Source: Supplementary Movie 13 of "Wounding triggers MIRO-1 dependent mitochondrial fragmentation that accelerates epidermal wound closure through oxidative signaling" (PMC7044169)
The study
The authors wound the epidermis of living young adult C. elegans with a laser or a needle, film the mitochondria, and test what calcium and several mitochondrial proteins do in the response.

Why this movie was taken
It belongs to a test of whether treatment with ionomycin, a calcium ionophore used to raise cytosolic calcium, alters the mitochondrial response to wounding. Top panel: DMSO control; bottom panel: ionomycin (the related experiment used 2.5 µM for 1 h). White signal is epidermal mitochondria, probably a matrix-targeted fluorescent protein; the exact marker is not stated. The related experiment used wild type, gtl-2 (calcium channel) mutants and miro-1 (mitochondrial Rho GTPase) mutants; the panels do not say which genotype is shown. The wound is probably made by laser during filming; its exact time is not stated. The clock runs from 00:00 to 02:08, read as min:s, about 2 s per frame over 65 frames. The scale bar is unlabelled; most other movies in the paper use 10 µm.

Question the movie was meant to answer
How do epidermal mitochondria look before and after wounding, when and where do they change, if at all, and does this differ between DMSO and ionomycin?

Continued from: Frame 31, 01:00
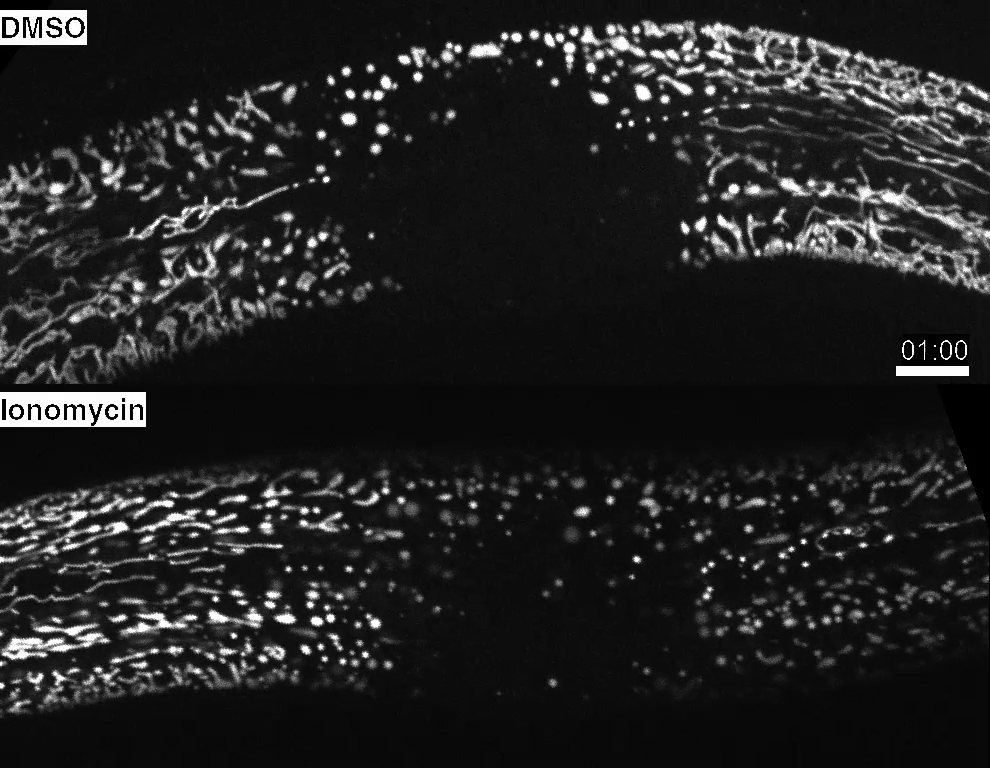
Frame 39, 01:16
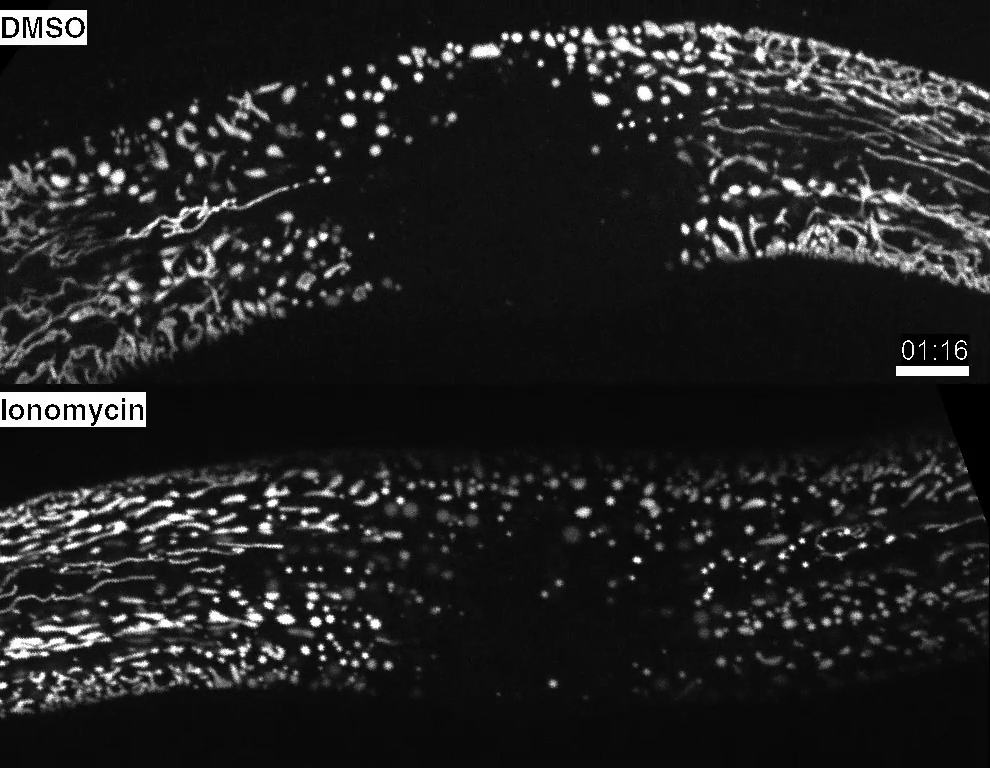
The slow rounding has moved deeper into the DMSO network on one flank, while most mitochondria elsewhere hold their shapes. There, curled and branched pieces well outside the cleared zone contract over several frames into plump, bright spheres, with emptier cytoplasm between them. The matrix label is retained as they round, so these organelles are probably reshaping rather than rupturing like those at the wound. Their delay of about a minute argues against direct laser damage and suits a lingering signal, such as persistent calcium acting through MIRO-1, which wound fragmentation here requires, unlike DRP-1 (PMC7855202); swelling or lost cytoskeletal attachment could produce the same spheres.

Close by, a thin axial thread stays continuous apart from its beaded tip, and most ring-like mitochondria and transverse tubules on the opposite flank change little, so sensitivity remains local. Nearer that margin, an axial strand goes on separating into round bodies. The ionomycin animal changes little: a few more rods shorten into dots, while smooth threads persist. Its shorter mitochondria may simply have less left to divide. Neither cleared zone visibly refills.

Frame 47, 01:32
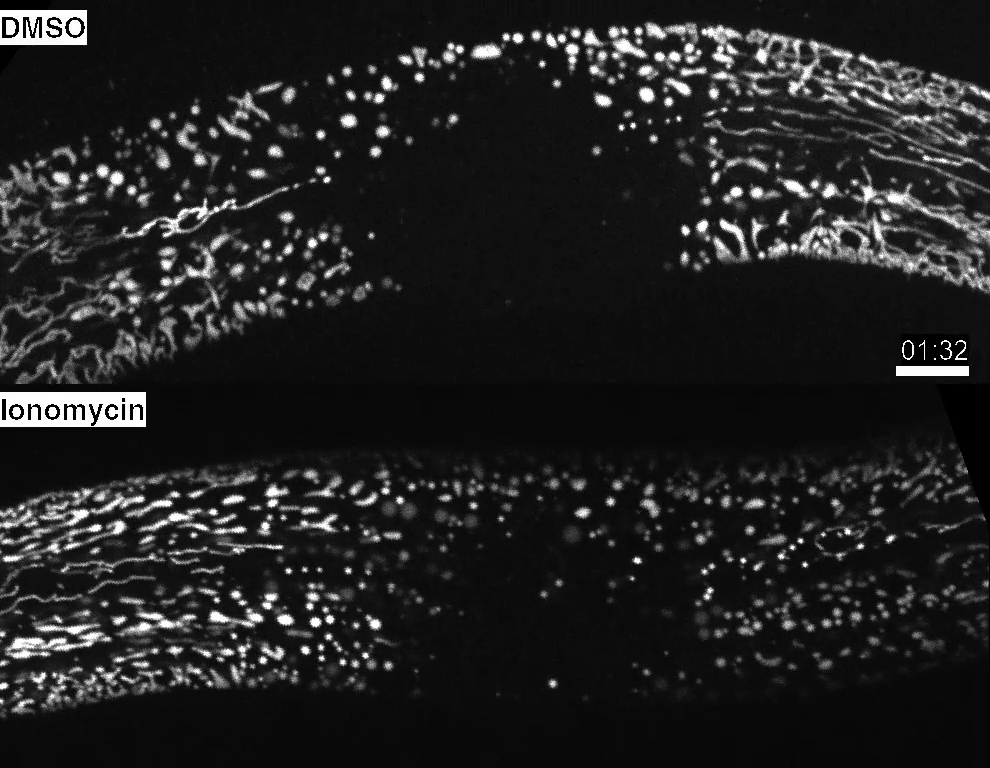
The mitochondria in both epidermises are slowing toward a plateau, about 80 seconds after wounding. Rounding in the DMSO flank is not quite finished: more pieces become compact spheres, and below the axial thread part of a hooked, branched mitochondrion resolves into separate round bodies. On the opposite side, axial threads, most ring-like mitochondria and the stubby transverse tubules at the margin largely hold their forms over 16 seconds, just beyond established dots. The ionomycin animal barely changes, and its smooth threads survive beside bead rows.

In other work on this epidermis, wound-induced calcium can stay raised for at least an hour (PMC7855202). If that holds here, prolonged calcium alone is not enough to break up every mitochondrion; steep local gradients, attachment or local MIRO-1 activity could set the boundary.

A beaded loop in the ionomycin animal still traces its curved outline, so its swellings are probably tethered or linked by fine bridges, and beading there need not mean completed fission. Neither network visibly rejoins or repopulates the cleared zone.

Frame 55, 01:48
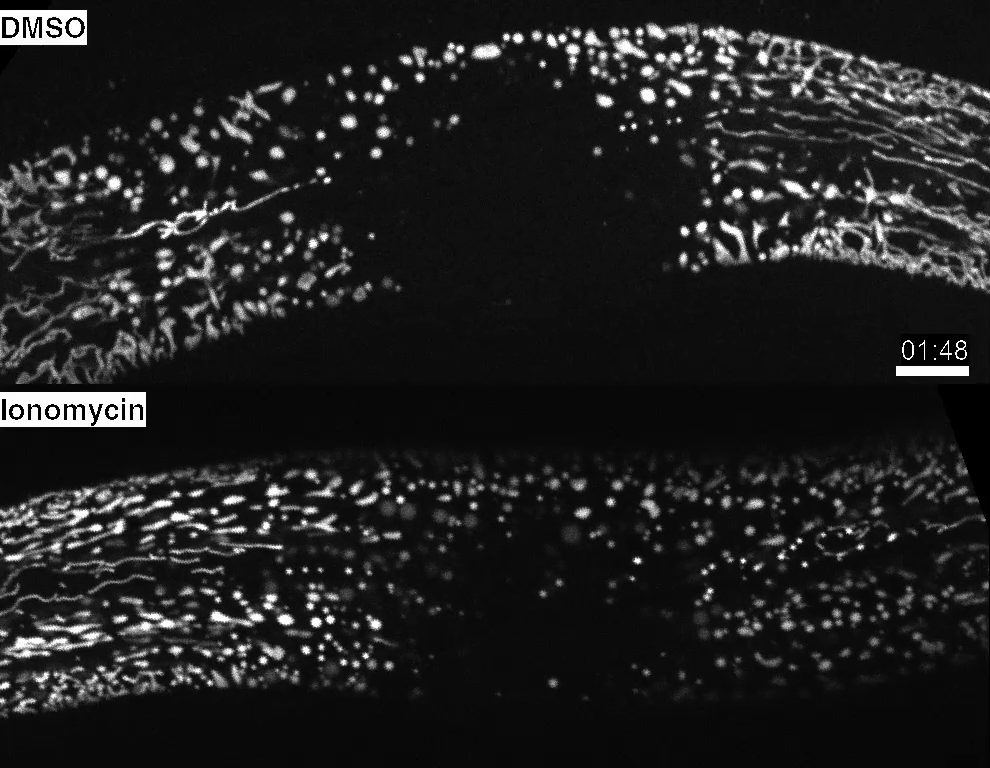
The mitochondria in both epidermises are close to a plateau, now almost 100 seconds after wounding, with no new wave of rounding. In DMSO, the separate spheres on the wound flank keep their positions and most of their label, so these rounded organelles show no sign of rupturing like those in the cleared zone. A few curled pieces on that flank and thin transverse tubules on the opposite side still draw in slightly, a slow tail of the same remodelling. The nearby axial thread stays continuous behind its beaded tip, and the joined mesh on the opposite side persists.

The ionomycin animal also keeps its rods, dots and smooth thin threads. If the ionophore did raise calcium throughout this shared cytoplasm, that rise plus a wound was still not enough to divide every mitochondrion; calcium is not measured here, so this remains an inference.

Spheres lying close together do not merge, and the cleared zones do not refill. Fusion and transport have therefore not visibly begun to rebuild the networks, though recovery could simply take longer than this.

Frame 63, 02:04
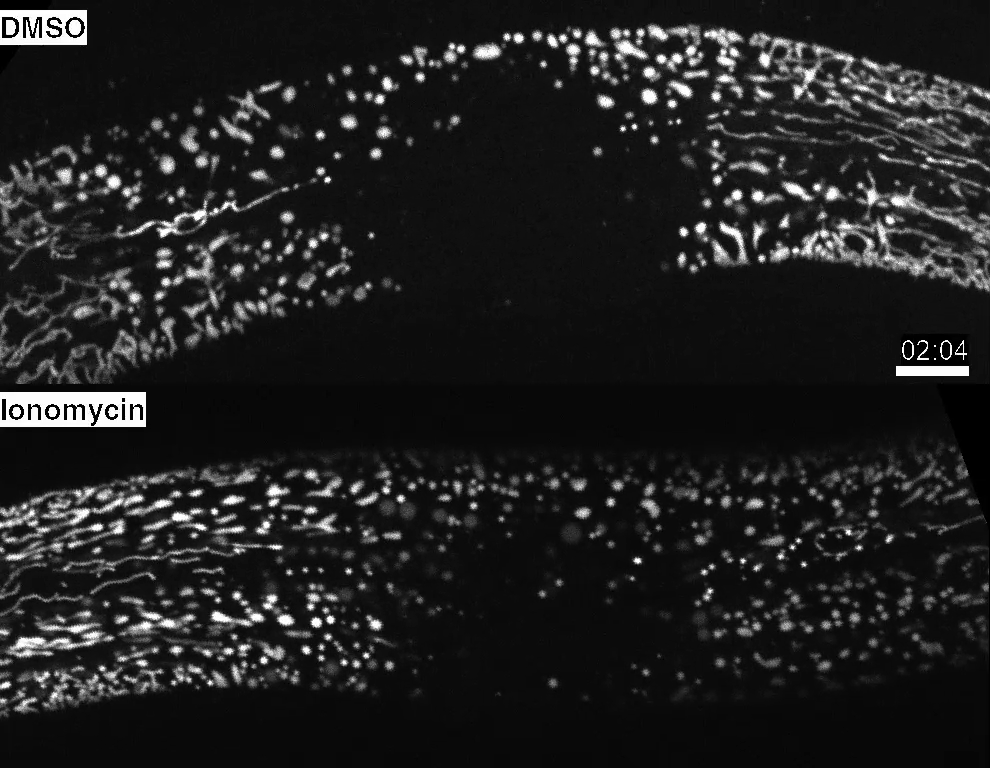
The mitochondria in both epidermises stay on their plateau, now nearly two minutes after wounding. In DMSO, the marginal spheres and stubby transverse tubules keep their shapes, and the axial threads and mesh beyond stay joined. The ionomycin animal likewise keeps its rods, dots, smooth threads and beaded loop. With no rejoining or repopulation, any rebuilding by fusion or transport must be slower than the initial damage.

The ionomycin cleared zone still holds scattered bright dots and pale round bodies that do not move together, whereas the DMSO zone holds almost none. The pale bodies dim by roughly a tenth over these 16 seconds, somewhat more than some bright spheres beside them. They may be swollen mitochondria with diluted matrix protein that now leaks only slowly, though bleaching or defocus could also explain them.

Both animals therefore show local loss and lasting fragmentation. Ionomycin's clearest difference was the shorter, less joined mitochondria before injury; it neither blocked the wound response nor made it uniform, and one animal each cannot show whether it changed its extent.

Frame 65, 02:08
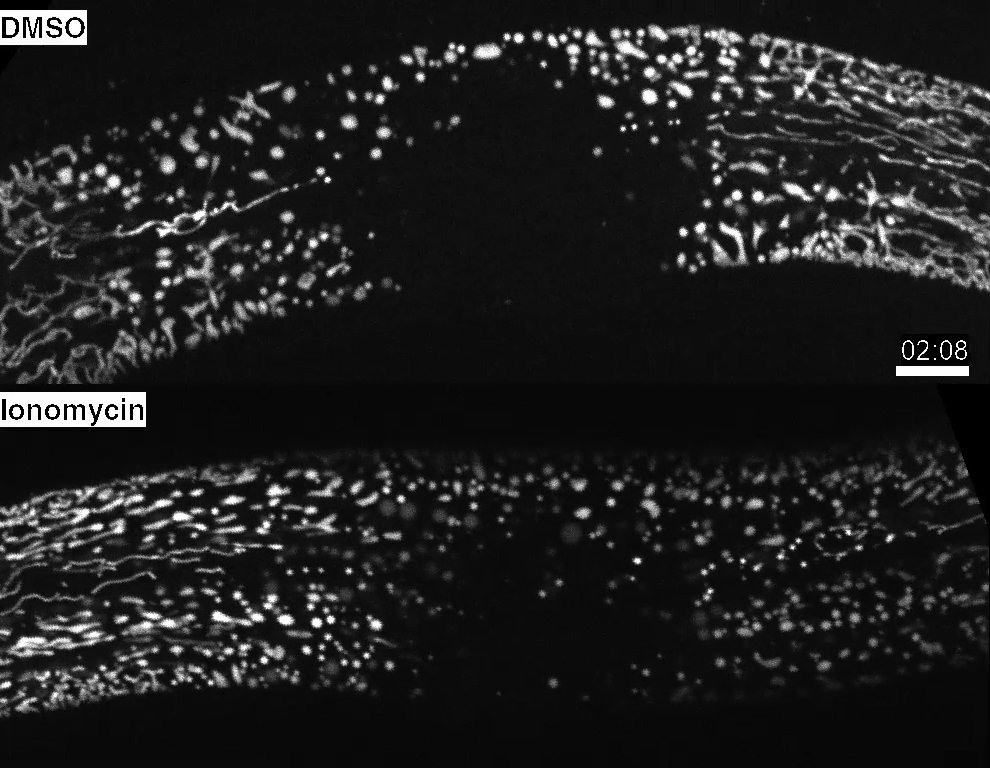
The mitochondria in both epidermises do not visibly change over these last 4 seconds, so the recording ends about two minutes after wounding with the plateau intact. In DMSO, the rounded organelles, the axial thread with its beaded tip and the distant mesh keep their forms. In ionomycin, the rods, bead rows, smooth threads and pale bodies do the same.

Even small, apparently separate dots stay in place, so they are probably confined by cytoskeleton, crowded cytoplasm or fine residual links rather than drifting freely. No rejoining or refilling of the damaged zones is visible, but 4 seconds is too short to exclude slow fission, fusion or transport. The film therefore cannot say whether this fragmentation is later reversed, or whether ionomycin would alter that recovery.

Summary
The worm's epidermis is mostly one syncytium, so its mitochondria share a cytoplasm through which injury signals can spread. Before wounding (00:00–00:08), mitochondria form a joined mesh with long threads in DMSO, but mostly short, separate rods with about half the junctions in ionomycin. Both animals are wounded between 00:08 and 00:10. Tissue on either side of the wound separates, mitochondria at the wound lose their label, probably by rupture, and nearby tubules bead within one frame. Beading runs outward along thin threads until about 00:14, fast enough to suggest a calcium, osmotic or tension signal.

A slower phase follows. Thicker rods and branches shorten into separate spheres, first more obviously in ionomycin (00:18), then in DMSO (00:26). In DMSO, rounding spreads well beyond the wound by 01:16. These spheres keep most of their label, so they are probably intact. In this epidermis wound fragmentation is known to need calcium and MIRO-1 but not DRP-1 (PMC7855202), so swelling, tension or lost anchorage are likelier shapers than classical fission. From about 01:32 to 02:08 both epidermises nearly plateau, with distant tubules surviving and no visible rejoining or refilling.

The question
The movie answers this partly. It clearly shows when and where mitochondria change: tubules and rods at 00:00–00:08, local loss and beading from 00:10, beading along threads at 00:14, and slower rounding around the wound from 00:18 to about 01:32. Both animals respond, so ionomycin does not block fragmentation. The clearest difference, shorter and less joined mitochondria in ionomycin, precedes the wound (00:00). Rounding looks earlier in ionomycin (00:18), but DMSO catches up and fragments widely (01:32, 02:08), and an untreated wild type in the study's Supplementary Movie 5 is already extensively rounded near its wound at the same time, so no lasting enhancement is evident. One animal per treatment, different starting shapes, unstated genotype and unmeasured calcium leave ionomycin's effect on the wound response unresolved.

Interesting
First, some axial threads stay continuous while mitochondria beside them round up (DMSO, 01:32–02:08; similar threads persist in ionomycin). Anchorage, local calcium or local MIRO-1 activity may set sensitivity. I am confident of the pattern, not the cause. Imaging calcium, microtubules and MIRO-1 together, then depolymerising microtubules, would test it.

Second, fast beading and slow rounding may be separate processes: physical pearling, then separation into spheres. I am moderately sure of two phases, but not that the spheres are cut apart. Because drp-1 mutants still fragment after wounding (Supplementary Movie 5), the useful test is to film wild type and miro-1 mutants at higher speed, with matrix photoactivation to see whether beads remain connected.

Third, the damaged zone in ionomycin keeps scattered dots and slowly dimming pale bodies, whereas that in DMSO is almost empty (02:08). Small separate mitochondria may limit the spread of rupture, but wound dose or focus could explain this, so my confidence is low. Matched laser doses, z-stacks, a membrane-potential dye and an outer-membrane marker in more animals would help, as would fusion-defective mutants without ionomycin.

